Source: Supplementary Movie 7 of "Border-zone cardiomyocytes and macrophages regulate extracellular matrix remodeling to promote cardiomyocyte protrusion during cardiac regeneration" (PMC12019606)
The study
The authors injure the ventricle of adult zebrafish with a liquid nitrogen-cooled probe (cryoinjury) and examine heart muscle cells, macrophages and extracellular matrix at the wound border and in the injured tissue during regeneration. For live imaging, hearts are cut into 100 µm vibratome slices and kept alive in culture.

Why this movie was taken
It is part of the description of macrophages in living ventricular slices at 10 days after cryoinjury. This movie is from the injured area; a companion movie shows the border zone. Macrophages carry Tg(mpeg1:EGFP), shown here in cyan. The text says the fish also carry a red heart muscle membrane marker (myl7:lck-mScarlet), but only cyan is visible in the frames seen. Single panel, confocal, 20x objective, 1.5 µm z-steps, one time point every 15 min. The printed clock runs from 00:00 to 08:00 h (the methods state 6 h for this type of recording). No scale bar is visible.

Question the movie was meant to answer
What shapes do mpeg1:EGFP+ cells in the injured area have, and how do they behave over several hours?

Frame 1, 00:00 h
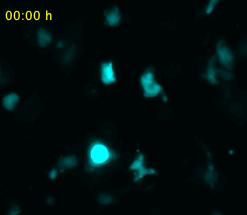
In the wound of a regenerating zebrafish ventricle, macrophages sit as separate cells in tissue where the cold probe killed the heart muscle. From other work, macrophages in such wounds engulf dead cells, remodel the fibrin- and collagen-containing matrix and signal to neighbouring cells. They move by pushing out actin-driven protrusions, and rounding up or spreading partly reflects how they grip the matrix around them. At 10 days the regrowing muscle is still replacing this tissue. The slice keeps the cells in their own matrix but cuts off circulation, so new blood monocytes cannot arrive; the recording asks what shapes the resident population takes and whether it moves.

At the start the mpeg1:EGFP+ cells are mixed in shape but mostly compact. One is round and intensely fluorescent, too saturated to reveal its interior, several are oval or blocky, and one has short arms pointing in different directions, as if probing its surroundings. Another, lobed cell encloses a darker pocket, possibly a vacuole with engulfed material, though an infolding or the nucleus could look similar. Fainter cells may lie deeper or express less reporter. Adult mpeg1 reporters can also label some B cells, so the roundest cells are not certain macrophages. One frame cannot show motility.

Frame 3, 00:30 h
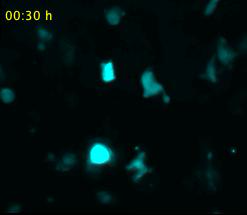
The macrophages remodel their edges within half an hour while most cell bodies hold their place, so this population is alive and probing but hardly travelling. The branched cell shows it best: it withdraws its longest arm, mostly within the first 15 minutes, and then extends a pointed arm on the opposite side while its centre stays put. That turnover probably reflects actin-driven protrusions that fail to gain a lasting grip on the matrix. One cell does shift, by roughly half its diameter, and rounds up as it goes; its neighbours stay still, which argues against slice drift. Compact migration with weak adhesion could explain this, as could simple loss of grip.

The lobed cell smooths into a wedge but keeps a thin, knob-tipped process, perhaps an anchored tail. Its dark pocket is no longer visible, so a transient infolding or a change of focus now seems likelier than a stable vacuole. The brightest round cell and the blocky cell barely change.

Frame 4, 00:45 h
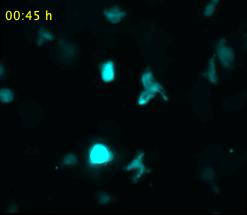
The wedge-shaped macrophage reorganises into three arms within 15 minutes without moving off its spot. Its body narrows at the middle, and a broad lobe pushes out by a fraction of the cell's length, ending in an intensely fluorescent tip, where cytoplasm has probably gathered or the cell has thickened. The thin process loses its knob and slims, yet its tip stays in nearly the same place, which fits an anchored process whose contents flowed back into the body. The new lobe has bright margins around a darker interior, so I dismissed a vacuole too early: a ruffle folding over, a cup taking up fluid or debris, or a vacuole are all possible, and a focus change could help reveal it.

At the wound's upper edge of view, a rounded macrophage sprouts two opposing points, showing that round cells can resume probing. The branched cell keeps its arms, while the brightest round cell hardly changes.

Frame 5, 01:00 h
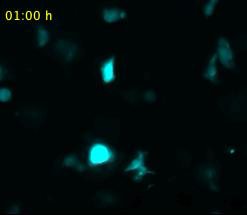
The three-armed macrophage has left the imaged layer or lost its GFP within 15 minutes, and only a faint round signal remains where its lower half lay. Its neighbours stay in place and in focus, so slice drift is unlikely. The cell may have let go, rounded up and slipped deeper, making its last reshaping a prelude to departure; rupture with loss of cytoplasmic GFP is also possible, and the faint signal could be another cell. Either way, my idea of a lasting anchor at its thin process is weakened.

Other macrophages keep switching between compact and probing shapes. The blocky cell, quiet until now, draws out a pointed corner, probably a new protrusion. The cell at the upper edge exchanges its two points for a rounded body with a small bud, while the forked cell nearby becomes oval. The branched cell sharpens its arms without travelling, and the brightest round cell remains inert.

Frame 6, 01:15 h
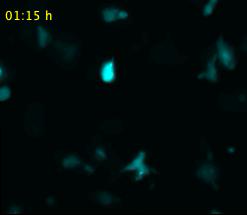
The brightest round macrophage abruptly loses its signal after an hour of near-immobility, leaving only a small faint patch within its former outline. Neighbouring cells hold position and focus, so the slice did not shift. Rupture with escape of cytoplasmic GFP is my leading guess: a rounded, inert cell could have been dying, and one this intense should leave some blur if it had only slipped slightly deeper. Rapid departure from the imaged depth remains possible, as no bursting or trail is visible. The patch could be a remnant or a dimmer cell previously hidden by the glare. The faint round signal left where the three-armed cell had been is also gone, which fits either continued departure or dispersal of a remnant.

The surviving cells keep probing in place. The blocky cell rounds into a teardrop, its pointed corner thinning to a spike, so that protrusion is probably retracting. The upper-edge cell enlarges its bud, the branched cell broadens, and a triangular cell in the paired group extends a foot sideways from its base.

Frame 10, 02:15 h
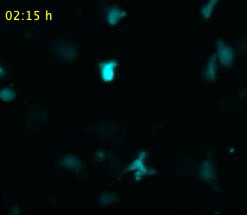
Wound macrophages spend this hour cycling protrusions out and back while most bodies stay put, so the limit is probably lasting traction rather than the ability to push. The triangular cell of the pair loses its sideways foot, puts it out again in the same direction, then withdraws it and ends as a spindle. The branched cell broadens one arm and draws another into a hair-thin filament, perhaps a new probe or a retraction fibre. The blocky cell's spike lasted another half hour, so I called its retraction too early; a second corner then grows opposite it, giving a two-horned front on an unmoved base.

A third macrophage, near the upper left, narrows and lengthens, then all but vanishes within 15 minutes while its neighbours stay visible. Because it was actively reshaping, squeezing out of the imaged depth seems likelier than rupture, though death is not excluded. The round cell at the left edge dims as it slips partly out of view at 02:00, then returns by 02:15 without visible arms.

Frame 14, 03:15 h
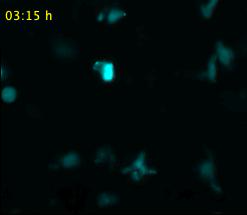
Wound macrophages keep rebuilding protrusions from the same positions, some fast enough to appear or vanish from one 15-minute frame to the next. The blocky cell loses one horn by 02:30, thins the other to a knob and withdraws it by 03:00, then by 03:15 pushes a broad lobe from that same side. The lobe's bright rim around a dim interior suggests a thin ruffle or a cup sampling fluid or debris, though no uptake is visible. The spindle cell of the pair again extends its sideways foot, so that edge may be a preferred site for protrusion.

The branched cell loses its hair-thin filament but keeps the thicker arm that bore it, which does not settle whether the filament was a probe or a retraction fibre. Dark pockets persist in its lower lobe from 02:30, possibly vacuoles or gaps between folded arms. A small body appears beside the upper-edge cell, either a lobe joined out of focus or another cell. The left-edge round cell moves inward by about a third of its diameter until 02:45, then slips most of the way back by 03:00, as if loosely held.

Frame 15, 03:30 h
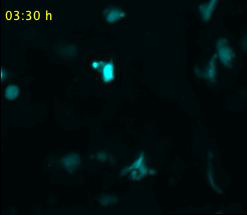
A round macrophage at the lower right loses its signal within 15 minutes, leaving a thin, curved strand where it lay. The strand is probably a second, narrow cell that the round one had overlapped: a streak along much the same line already showed through and beyond the round body at 00:00, 00:30 and 01:45, and that body bulged to one side of it. The round cell then either left the imaged depth or died. A single cell thinning along a matrix fibre or narrow gap remains possible, because body and strand touched throughout.

The blocky cell gathers its broad lobe into an intensely fluorescent knob on a thin stalk. That looks more like a collapsing ruffle or a swelling bleb than a stable cup. The spindle cell's foot lengthens and curls as its body thins, while the branched cell's lower lobe rings a dark pocket, favouring a vacuole or a closing fold.

The left-edge round cell moves inward again by about a quarter of its diameter, regaining the position it held at 02:45, without visible arms, while its neighbours stay put.

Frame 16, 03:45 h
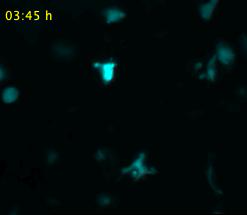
The faint lower-left macrophage either crawls about one body width away from the branched cell within 15 minutes or drops out of the imaged depth, unmasking a dimmer neighbour. Its signal is now smaller and weaker at the new position, where only a haze lay before, so I cannot choose; the branched cell holds its place, which excludes slice drift.

The left-edge round cell slips back by about a quarter of its diameter, again without visible arms, so it is probably jostling with weak adhesion rather than travelling inward.

The blocky cell's knob shrinks while its stalk thickens and a corner re-forms opposite, which fits contents flowing back into the body. The spindle cell's foot now shows as two separate spots, probably parts of a thin process whose link is too faint or out of focus, though shed fragments are possible. The branched cell's pocket holds a fluorescent spot, perhaps engulfed material or a fold. The curved strand dims but keeps its lower tip, which fits a persistent grip there.

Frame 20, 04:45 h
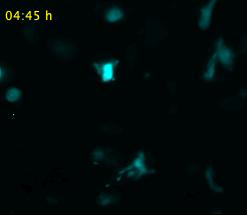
The branched macrophage remodels the arm nearest its pocketed lobe, drawing it into thin strands while its centre stays put. The pocket and its fluorescent spot last until 04:30, then open into gaps between strands by 04:45, favouring a fold over a sealed vacuole. Small spots now line up beyond that arm. They may be a retracting process breaking into beads, shed fragments or autofluorescent debris. The displaced lower-left signal is gone by 04:00.

The spindle cell's two spots rejoin its body by 04:00, so they were probably parts of one process. Its foot beads again at 04:15, broadens by 04:30 and is gone by 04:45, supporting a preferred protrusion site. The blocky cell rebuilds two horns, with a thin web beside one, after a brief rear spike. The curved strand lengthens and shortens from its upper end while its lower tip holds, strengthening the case for lasting grip there.

The upper-right macrophage stretches inward, its leading end advancing by more than half the diameter of a round cell while a narrow tail still reaches the edge of view: probably forward protrusion, here with real advance. The left-edge round cell still jostles without visible arms.

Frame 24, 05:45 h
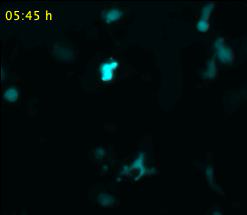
Wound macrophages redistribute cytoplasm among existing and renewed protrusions this hour, and one keeps advancing. The upper-right cell's leading end moves inward until 05:30, swelling from 05:00 into a round, more intensely fluorescent ball. The ball's signal nearly triples while the stalk behind it dims and thins, so contents have probably flowed into the front ahead of a tail still attached behind, although a large bleb or a second cell lying against it could look alike.

The blocky cell switches sides fast: two knobbed projections replace its opposite horn at 05:30, then vanish by 05:45 as a thick lobe returns on the horn's side. Its base stays put, suggesting competing protrusion sites. The spindle cell re-forms its sideways foot by 05:30, again at the preferred site.

The branched cell's strands now arch around a large dark gap, open on one side. They may straddle unlabelled matrix or debris, but no engulfment is visible. The curved strand's lower end fades and reappears while signal gathers higher up, so its grip there is less certain than I claimed.

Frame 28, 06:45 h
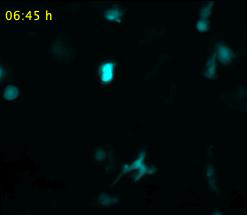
The blocky macrophage swaps its broad lobe for several slender projections, then pulls nearly all of them in, so one cell can alternate between different kinds of protrusion without travelling. The lobe shrinks to a knob on a stalk by 06:00, fine spikes appear beside it by 06:15, and knobbed, partly branched processes point several ways at 06:30. Fifteen minutes later the body is a nearly smooth oblong on the same base. Such fast withdrawal probably means that few of these probes gripped the matrix firmly.

The branched cell partly fills its gap with short strands, then reopens it as a notch, which supports a space between arms. By 06:45 it has a straight filament running along the line where the spots lay, so those were probably parts of one thin process rather than debris.

The upper-right cell stops advancing for the hour, but its two ends trade signal: the ball gains as the stalk dims by 06:15, and the reverse follows at 06:30. That fits cytoplasm shifting within one connected cell better than two cells that merely touch, though a change of depth could contribute.

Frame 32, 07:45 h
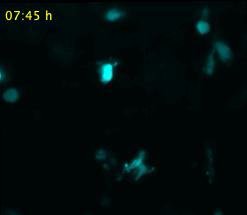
The upper-right macrophage draws up its rear: by 07:00 its stalk has left the edge of view, and it dims as the ball ahead gains signal by about half and edges forward. Extension, swelling of the front and then retraction of the tail make one slow step of migration the likeliest reading, although two cells moving in depth are not excluded.

The blocky macrophage resumes probing from the end it had just smoothed: two spikes by 07:00 and a third by 07:15, merged into a corner at 07:30 and fine tips again at 07:45. Its saturated base never moves, so that end is probably a lasting protrusion site despite the rapid turnover. In the pair, the plumper cell extends a taper away from the spindle by 07:00 and has withdrawn it by 07:45, so it can probe too.

The branched cell's straight filament shortens by 07:15 and leaves spots along its path, which fits a thin process retracting or beading. The curved strand is continuous and lengthened until 07:15, then breaks into beads by 07:45. That could mean fragmentation, but neighbouring cells turn grainy in the same frame and the tailed cell below nearly vanishes, so a local change of depth could explain all three.

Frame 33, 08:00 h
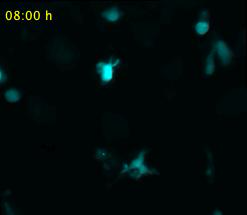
The blocky macrophage ends the recording as it spent much of it, pushing out several kinds of protrusion from an unmoved, saturated base. Within 15 minutes its fine tips become a longer, thick-ended spike and a thin one beside it, while a broad lobe with a brighter rim bulges on the opposite side, probably a ruffle or fold. The branched cell fills out its centre, lengthens one side arm and again rings a dark pocket along its lower edge. Because an earlier pocket there opened into gaps, another fold or cup is likelier than a lasting vacuole.

The tailed cell below the branched one is now gone, after dimming sharply in the previous frame. The curved strand's beads give way to a faint, smoother streak with one brighter swelling, which weakens fragmentation and favours a change of depth. An elongated cell sharpens at the lower-left corner, perhaps by entering the imaged layer. The upper-right cell is now a ball with a short, faint tail.

Over eight hours, then, these wound cells range from round to branched and mostly probe in place. Several disappear, and only the upper-right cell appears to advance, by about one round-cell diameter; none migrates far within view.

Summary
Macrophages in a regenerating wound clear dead cells and remodel matrix, as known from other work, by extending actin-driven protrusions that can probe, engulf or pull the cell forward. In zebrafish embryos, single macrophages pass through round, amoeboid, star-like and elongated shapes as they migrate (PMC8115330). Here the mpeg1:EGFP+ cells changed shape as readily but mostly without travelling. From 00:00 to 01:00 h, the branched cell swapped arms around a fixed centre, while a lobed cell took on three arms and was lost from the imaged layer. At 01:15 h the brightest round cell lost its signal, by rupture or by leaving that layer.

From 02:15 to 08:00 h, the blocky cell cycled through horns, lobes, knobs and fine spikes above an unmoved base, and the spindle cell repeatedly extended one foot until about 05:30. At 03:30 a round cell vanished and left a curved strand, probably a second cell it had overlapped since the start. The upper-right cell is the likely exception to probing in place: its front stretched inward until 05:30 and swelled into a ball, and by 07:00 its tail had left the edge of view, a net advance of about one round-cell diameter if this is one cell. The round cell at the left edge shifted back and forth without visible arms. Weak or brief grip on the matrix could explain probing without travel, but adhesion was not measured.

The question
The mpeg1:EGFP+ cells range from round, oval and blocky to spindle-shaped and branched. Round or compact shapes are common, and individuals switch between compact and protrusive forms within 15–30 minutes. Most stay in place for hours; a few shift by up to about one cell diameter. Six of some 15–20 cells are lost from view at different times (01:00, 01:15, 02:15, 03:30, 04:00, 08:00), while their neighbours stay in place.

The movie answers the question partly. Mixed shapes are clear at 00:00, and probing in place is clear when 01:00, 03:30, 05:45 and 08:00 are compared. Migration in depth, cell death and phagocytosis remain unresolved. Without a scale bar, speeds cannot be given. In the companion border-zone movie, cells lie closer together and more look elongated or branched, but one field of each cannot establish a difference. Some round cells could be B cells.

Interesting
First, two cells reuse protrusion sites: the blocky cell's upper end (01:00–08:00) and the spindle cell's foot (01:15–05:30). This could reflect stable polarity or a local matrix gap. I am confident of the recurrence but not of the cause; an F-actin reporter, matrix labelling and Arp2/3 inhibition would test it.

Second, the branched cell repeatedly forms a dark pocket on its lower side (03:30, 05:45, 08:00). It may be straddling matrix or debris, or making repeated attempts at engulfment. I am fairly sure the site recurs, but uptake is a guess; faster volumetric imaging with a membrane marker and pH-sensitive debris would test it.

Third, a faint patch stays in every frame from 01:15 to 08:00 where the brightest round cell vanished, almost unmoved, and is grainy with a bright dot at the end. It could be a corpse, a neighbour holding its remains, or an unrelated dim cell. My confidence in any of these is low; a death dye, photoconversion of single cells and deeper stacks would distinguish them.

